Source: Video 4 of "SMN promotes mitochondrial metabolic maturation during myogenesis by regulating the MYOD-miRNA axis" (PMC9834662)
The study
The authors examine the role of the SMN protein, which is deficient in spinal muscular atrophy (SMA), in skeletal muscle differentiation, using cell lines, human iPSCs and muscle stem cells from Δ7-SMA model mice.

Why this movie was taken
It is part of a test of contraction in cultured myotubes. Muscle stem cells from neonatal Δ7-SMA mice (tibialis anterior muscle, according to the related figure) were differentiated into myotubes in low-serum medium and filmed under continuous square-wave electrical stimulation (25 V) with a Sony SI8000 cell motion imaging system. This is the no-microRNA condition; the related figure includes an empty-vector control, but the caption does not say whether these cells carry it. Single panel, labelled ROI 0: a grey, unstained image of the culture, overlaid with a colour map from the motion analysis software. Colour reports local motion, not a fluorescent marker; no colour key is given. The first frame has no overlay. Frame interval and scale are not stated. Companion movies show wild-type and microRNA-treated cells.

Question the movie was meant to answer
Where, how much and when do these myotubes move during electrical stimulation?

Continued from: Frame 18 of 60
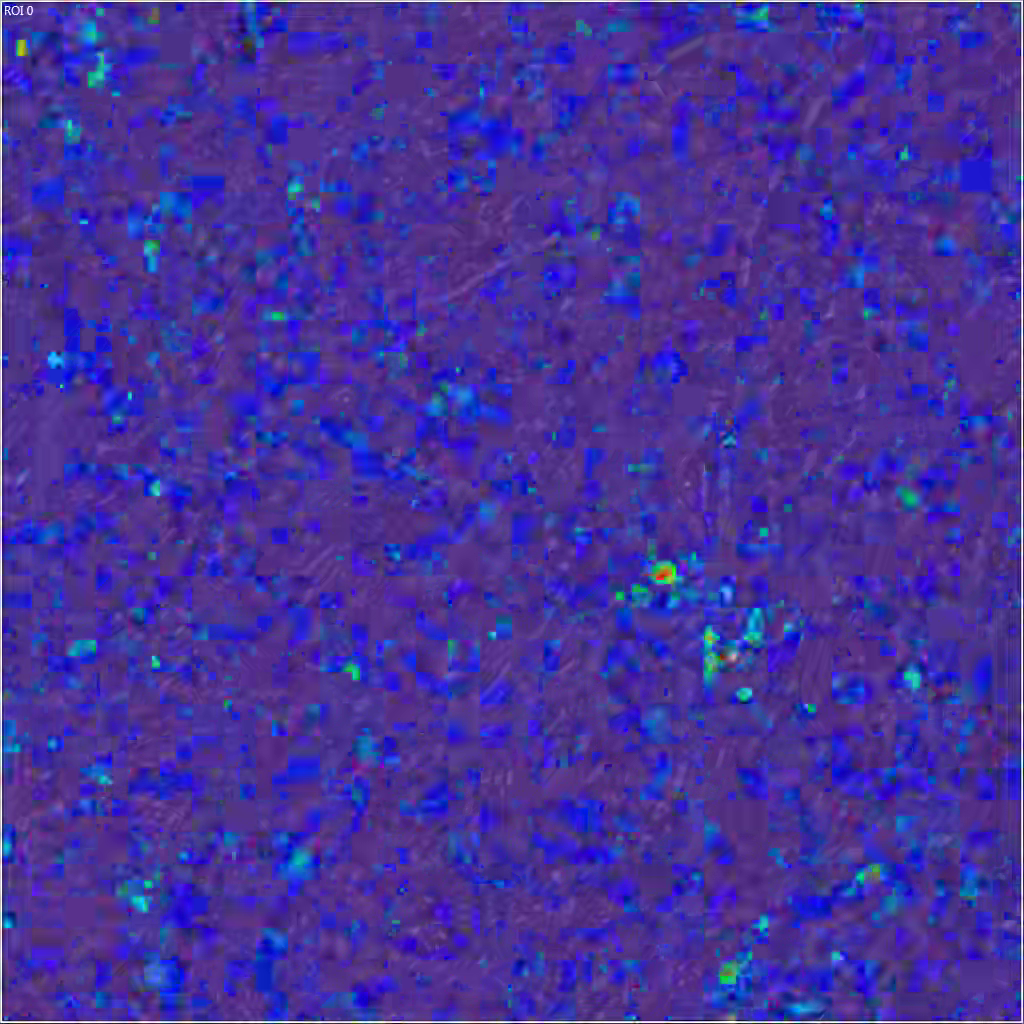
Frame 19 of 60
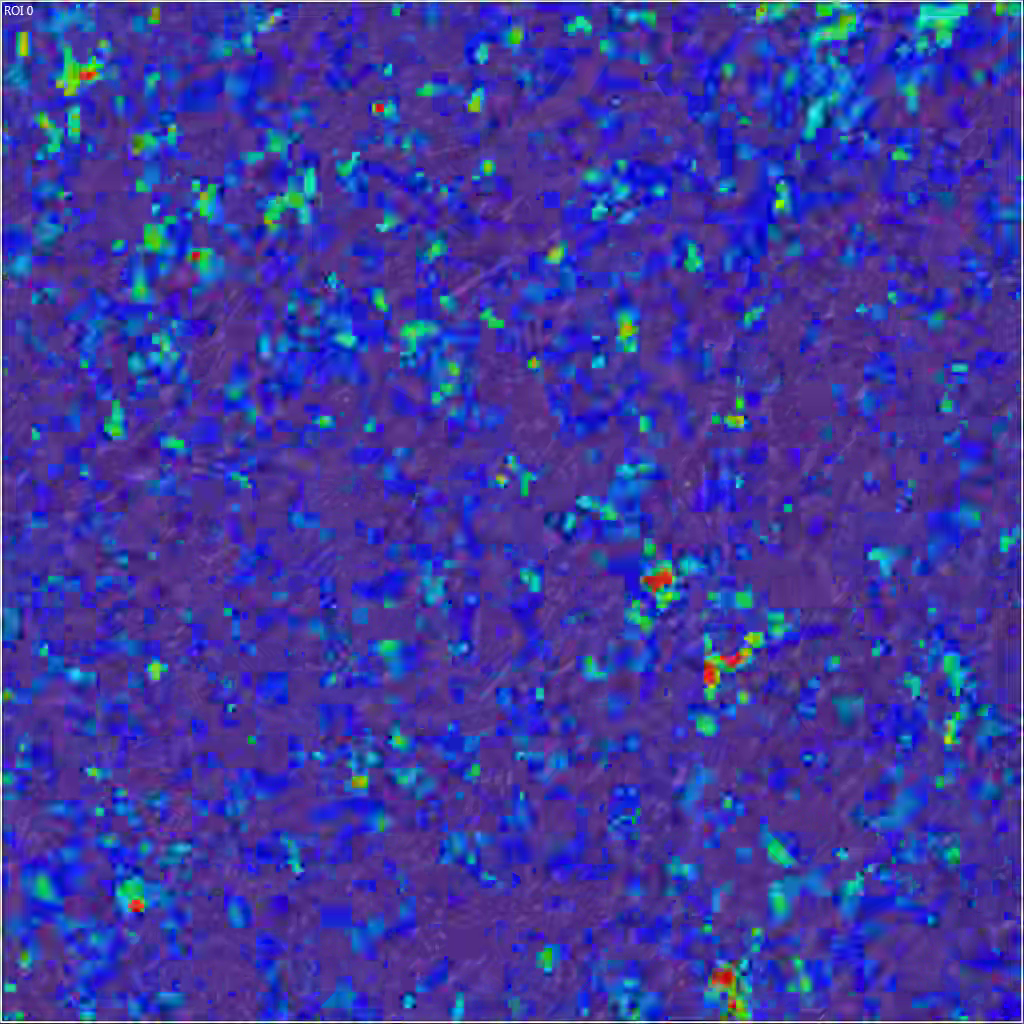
The first muscle to stir is a fainter stretch near one corner, at the upper end of the oblique line. Broken motion spreads along and around it, while most of the visible oblique myotube shows no continuous band. At frame 3 a similar, weaker chain lay there one frame before the lower stretch moved, so this could be the beginning of a second event along the line. The interval between them is 16 frames.

Signal also rises at both sites beside the upright myotube and at the spot farther down. These are where ringed shadows of floating debris lie in the unprocessed film, so their joint strengthening is not a shared response of muscle. Flicker rises across the rest of the culture as well, without outlining cells and without a shift of the whole field. Because that background is so high, the corner activity alone would not establish a contraction.

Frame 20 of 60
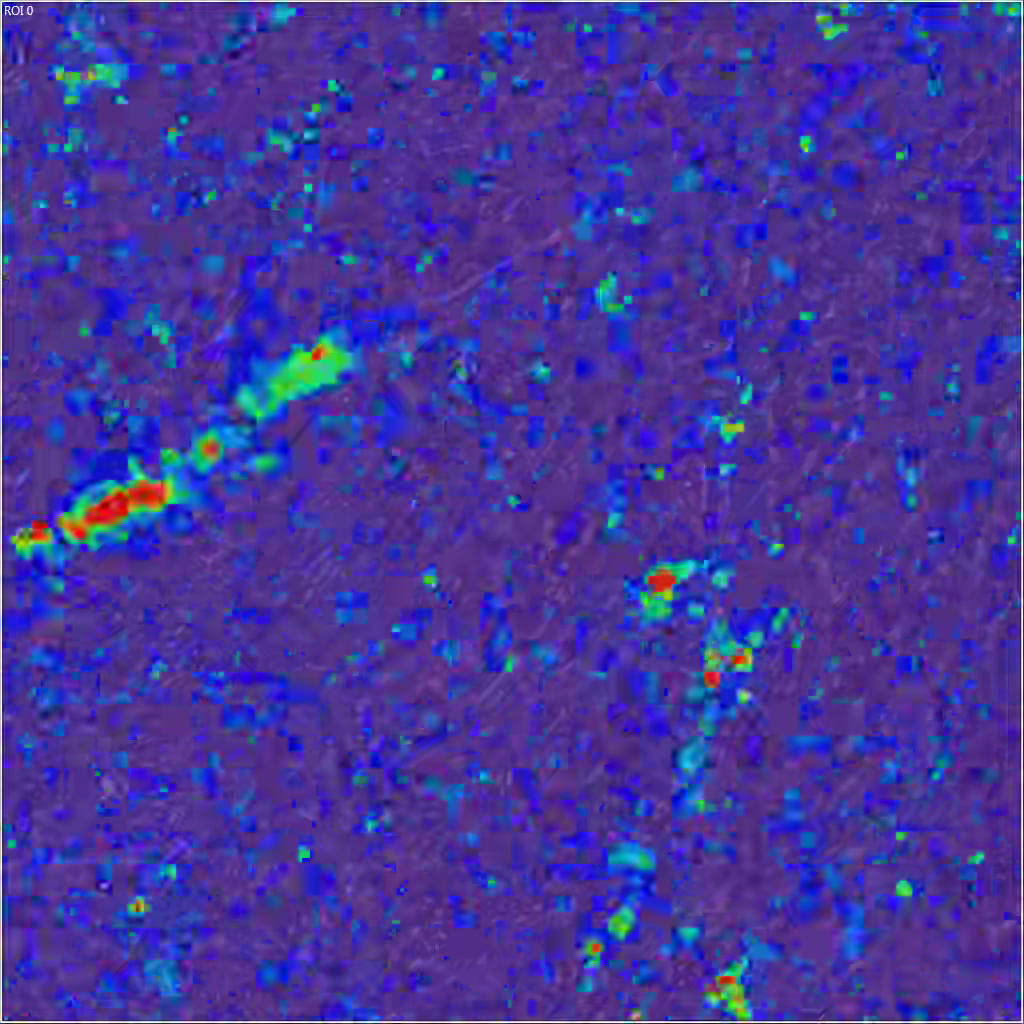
The oblique muscle twitches: within one frame, strong motion appears along a long lower stretch of it while the surrounding culture becomes quieter. Noise would be unlikely to pick out one cell's axis this way; calcium release making its sarcomeres pull nearly together would. In the unprocessed film the same stretch shifts abruptly at this moment and stays displaced, as a shortened cell should. Motion is strongest toward one end, broad but weaker toward the other, and narrow between them, which patchy sarcomeres, uneven anchorage or more than one cell in the line could produce. The visible myotube beyond the upper end stays nearly still on the map.

A similar band ran along this stretch at frame 4, 16 frames ago, and both times the far upper end stirred one frame earlier.

The upright myotube responds too, more weakly: faint motion extends down it, with a broken chain beyond it, and its edge shifts in the unprocessed film over the same few frames. Separate cells moving together fit one pulse exciting them, though no pulse is marked. At least two SMN-deficient myotubes therefore probably retain working excitation–contraction coupling. The intense patches beside the upright myotube coincide with floating debris and add nothing to this.

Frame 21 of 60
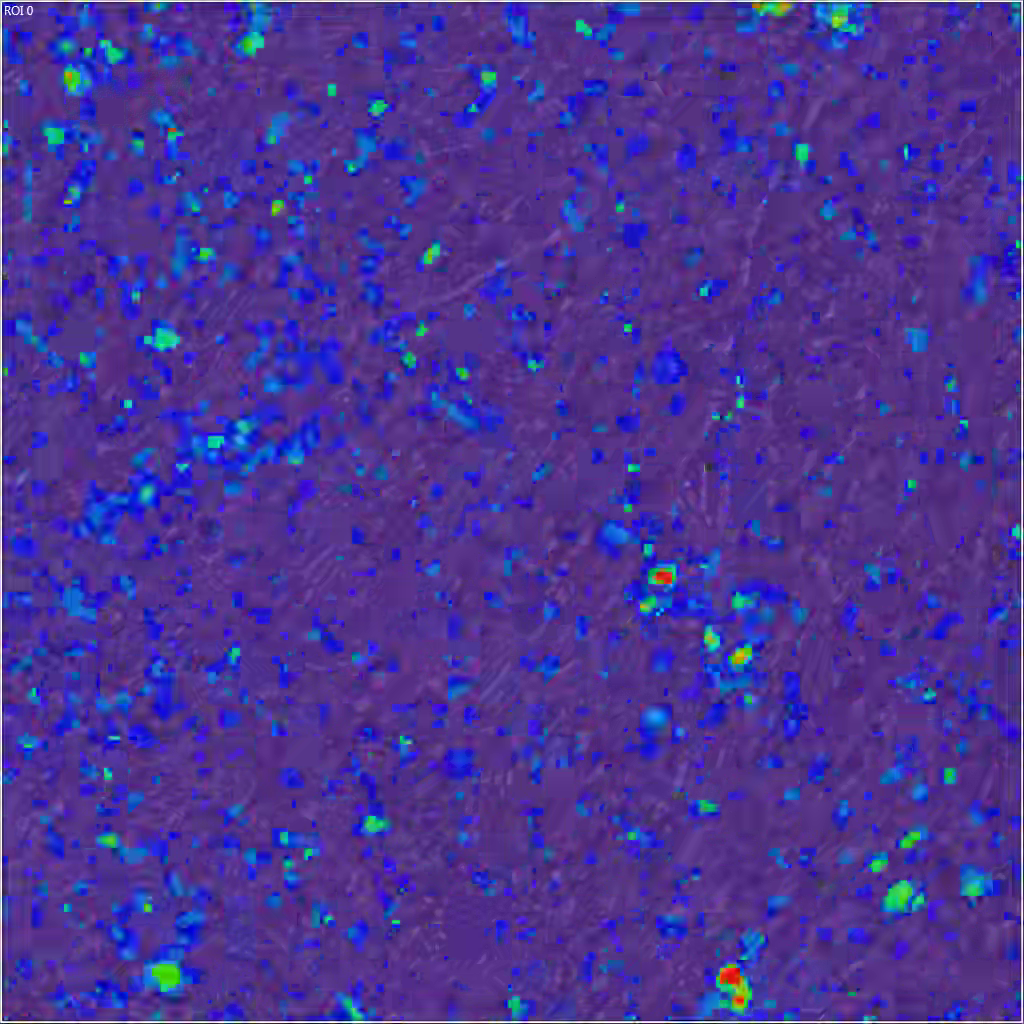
The oblique muscle has stopped shortening but has not relaxed. Its strong band collapses within one frame to weak, broken motion along and just beside the same stretch. The speed map alone could not tell a cell paused in its shortened state from one already back at rest, but the unprocessed film can: the stretch is still displaced near its maximum. The calcium that triggered the twitch is probably still being cleared by SERCA, so cross-bridges are only now starting to let go.

The upright myotube does the same, its motion fading on the map while its edge remains shifted. Matching behaviour in separate cells supports a shared pulse. The compact core beside the upright myotube and the spot near the culture's edge stay intense. They do not switch off with the muscle because they mark debris drifting in the medium, whose ringed shadows are visible in the unprocessed film.

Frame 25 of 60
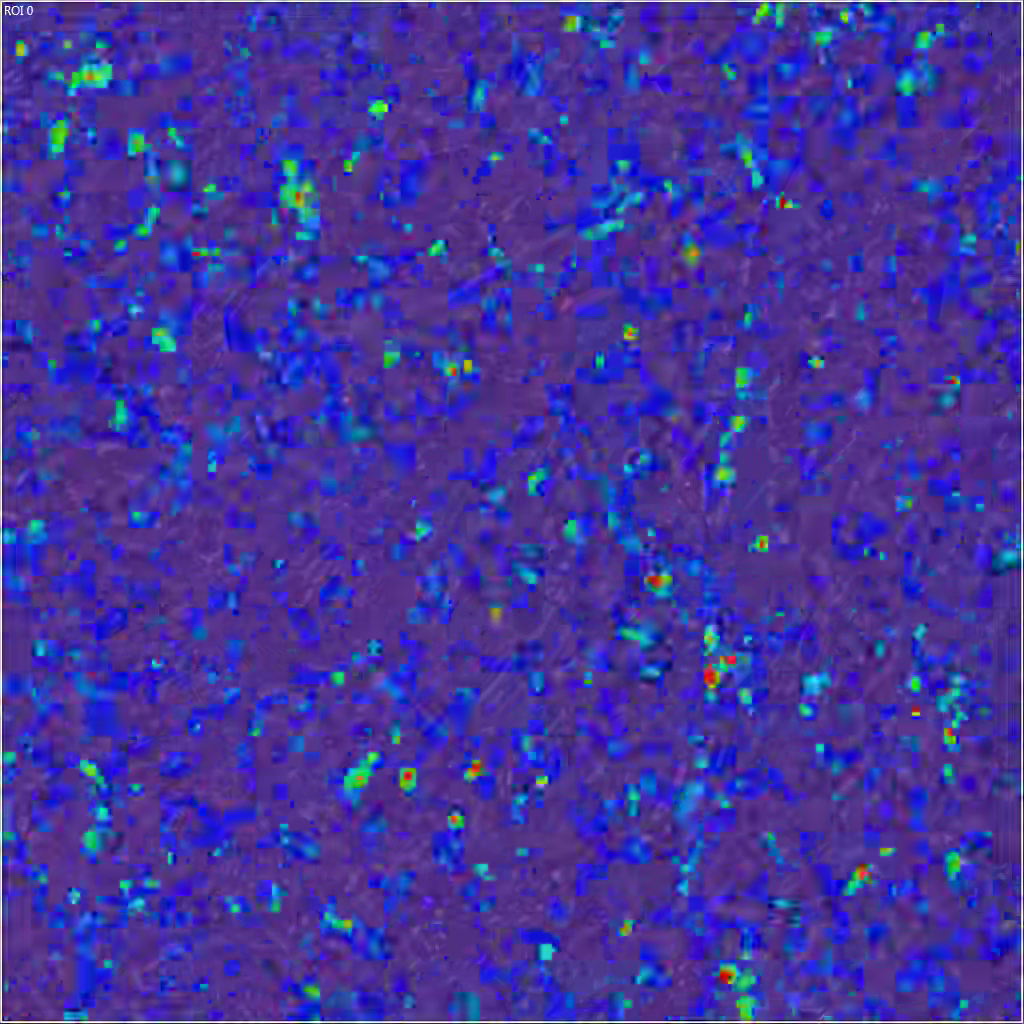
The muscle relaxes. In the unprocessed film the oblique stretch and the edge of the upright myotube slide back toward their resting positions over these frames, much more slowly than they shortened. This gradual return fits SERCA lowering calcium and the stretched surroundings pulling the cells back.

On the map, a thin, broken line follows the upright myotube down its length at frame 23, after a quiet frame, and is mostly gone one frame later. It comes while that myotube is recoiling, three frames after its shortening began, so re-lengthening is a better reading than a new contraction. The oblique line shows no matching second band, probably because its return is spread over more frames and each step is too small to register.

By frame 25 parts of the upright line reappear, but weak signal thickens across the whole cell layer with them, outlining no other myotube and with no shift of the whole field, so this is weak evidence. The hot spots beside the upright myotube and near the culture's edge are still those of floating debris.

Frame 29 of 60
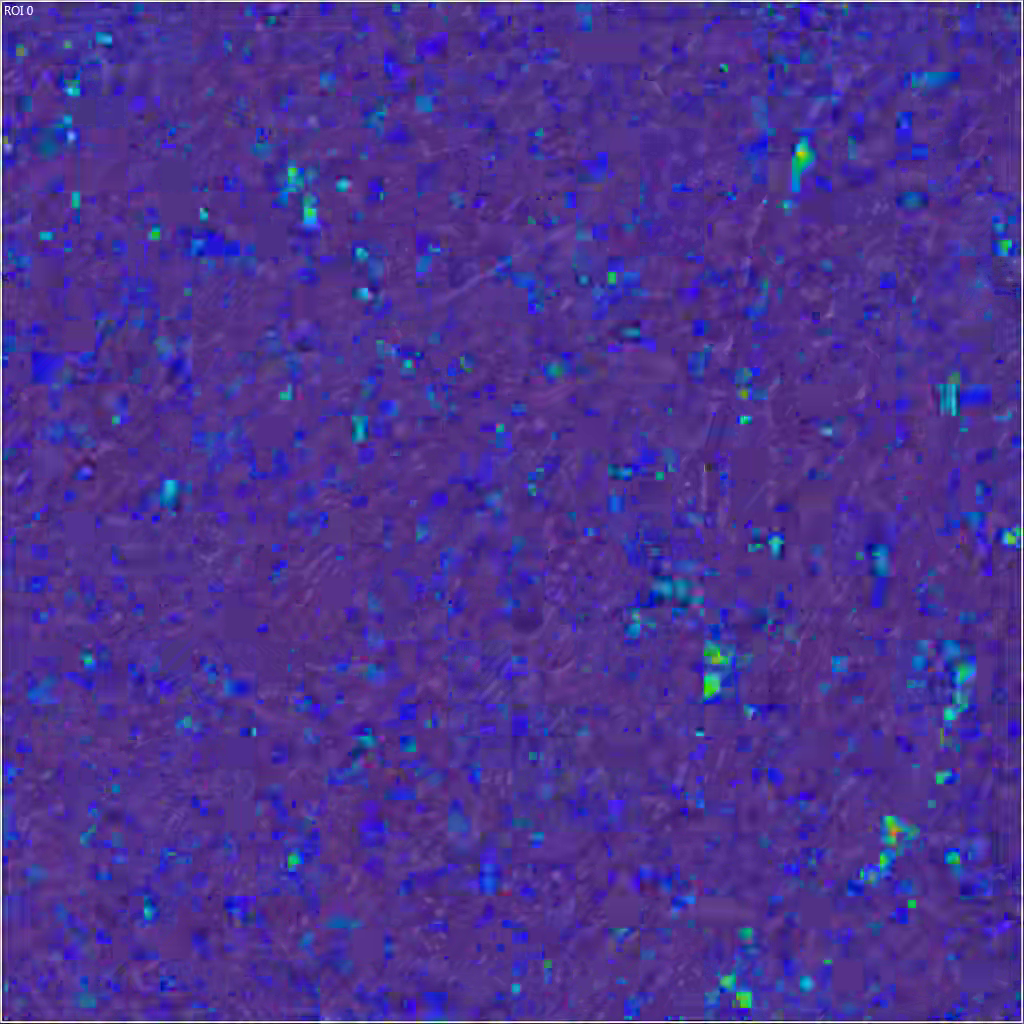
The muscle has returned to rest. The oblique line is close to its original position in the unprocessed film, as is the upright myotube, and no band marks either one. Such a pause is expected between twitches once calcium is back in the sarcoplasmic reticulum.

The remaining signal is local. Patches beside the upright myotube lit up at frame 27 and then faded, while one on its edge persists. These lie under the drifting ringed shadows of floating particles, and the smooth myotube edge is itself hard to track, so the persistence does not show local pulling. The spot near the culture's edge has the same origin.

A broken chain now strengthens along one side of the culture, but the cells at its persistent spots show no unusual change in the unprocessed film. It is more likely noise on poorly textured cells than another responding myotube. The flicker seen at frame 25 has largely gone.

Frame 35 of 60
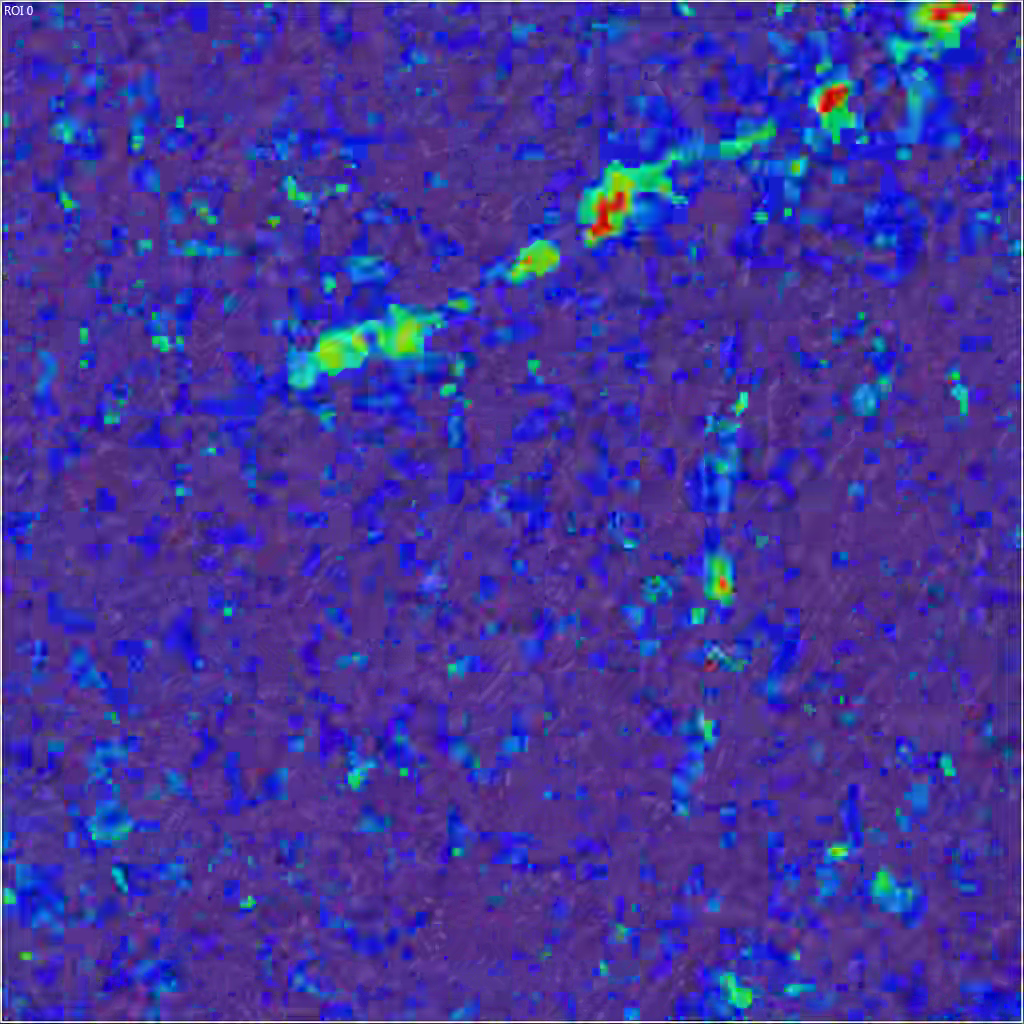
The upper stretch of the oblique line now twitches strongly, having shown little continuous motion when the lower stretch moved at frames 4 and 20. Almost still one frame earlier, it moves as a nearly continuous band along the visible myotube, with intense patches in line toward the culture's corner, either more of the same cell or another excited with it. Several peaks along the band favour uneven sarcomere force or anchorage. Weaker motion beside it probably comes from neighbours being tugged.

The upright myotube moves lengthwise in the same frame, more weakly, and its edge shifts in the unprocessed film as it did around frame 20. Joint onset in separate cells against calmer surroundings supports one field pulse reaching both.

Fainter motion marked the upper end of this line at frames 3 and 19, so its events are 16 frames apart. The wild-type companion culture responds at nearly the same interval, 16–17 frames. Two separate cultures would hardly share a spontaneous rhythm, so the electrical stimulation probably sets the pace, although no pulse is marked. These SMN-deficient myotubes can therefore contract repeatedly.

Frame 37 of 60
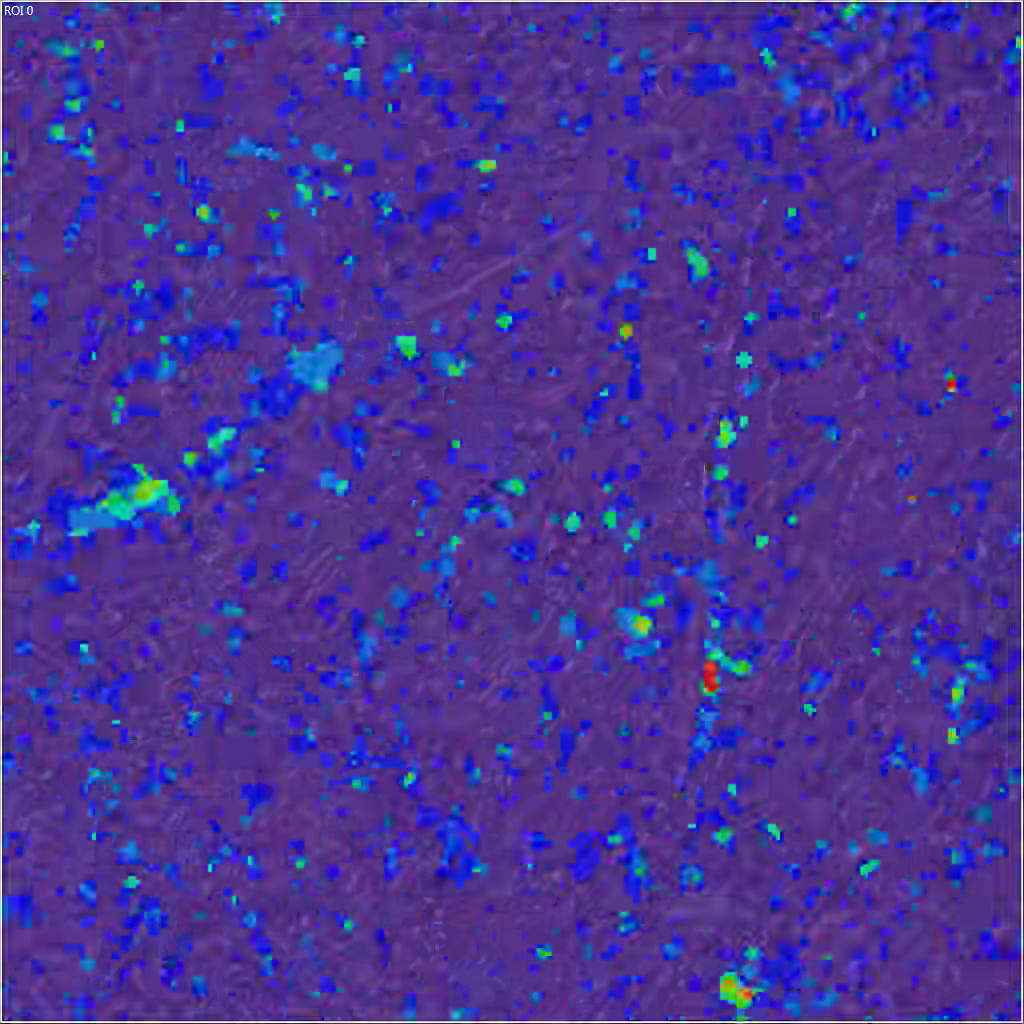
The oblique line of muscle contracts in two stages. The upper band ended within one frame, and after that quiet frame the lower stretch moves. In the unprocessed film the upper stretch is still displaced at this moment, so the later motion is not simply its recoil. An action potential or calcium wave spreading along one cell would not be expected to skip a frame. More likely two or more myotubes lie end to end and respond to the same pulse with different delays, or the shortened upper cell pulls on the lower one.

The lower stretch moved at frames 4 and 20 as well, each time one frame after the upper end stirred, so the order is the same in all three events and the lower stretch keeps an interval of 16–17 frames.

The upright myotube is held in its shifted position, with only weak, broken motion along it. The intense patch on its edge and the spot near the culture's edge brighten together, but both lie under or beside floating debris, so this is not evidence of force passed along the cell.

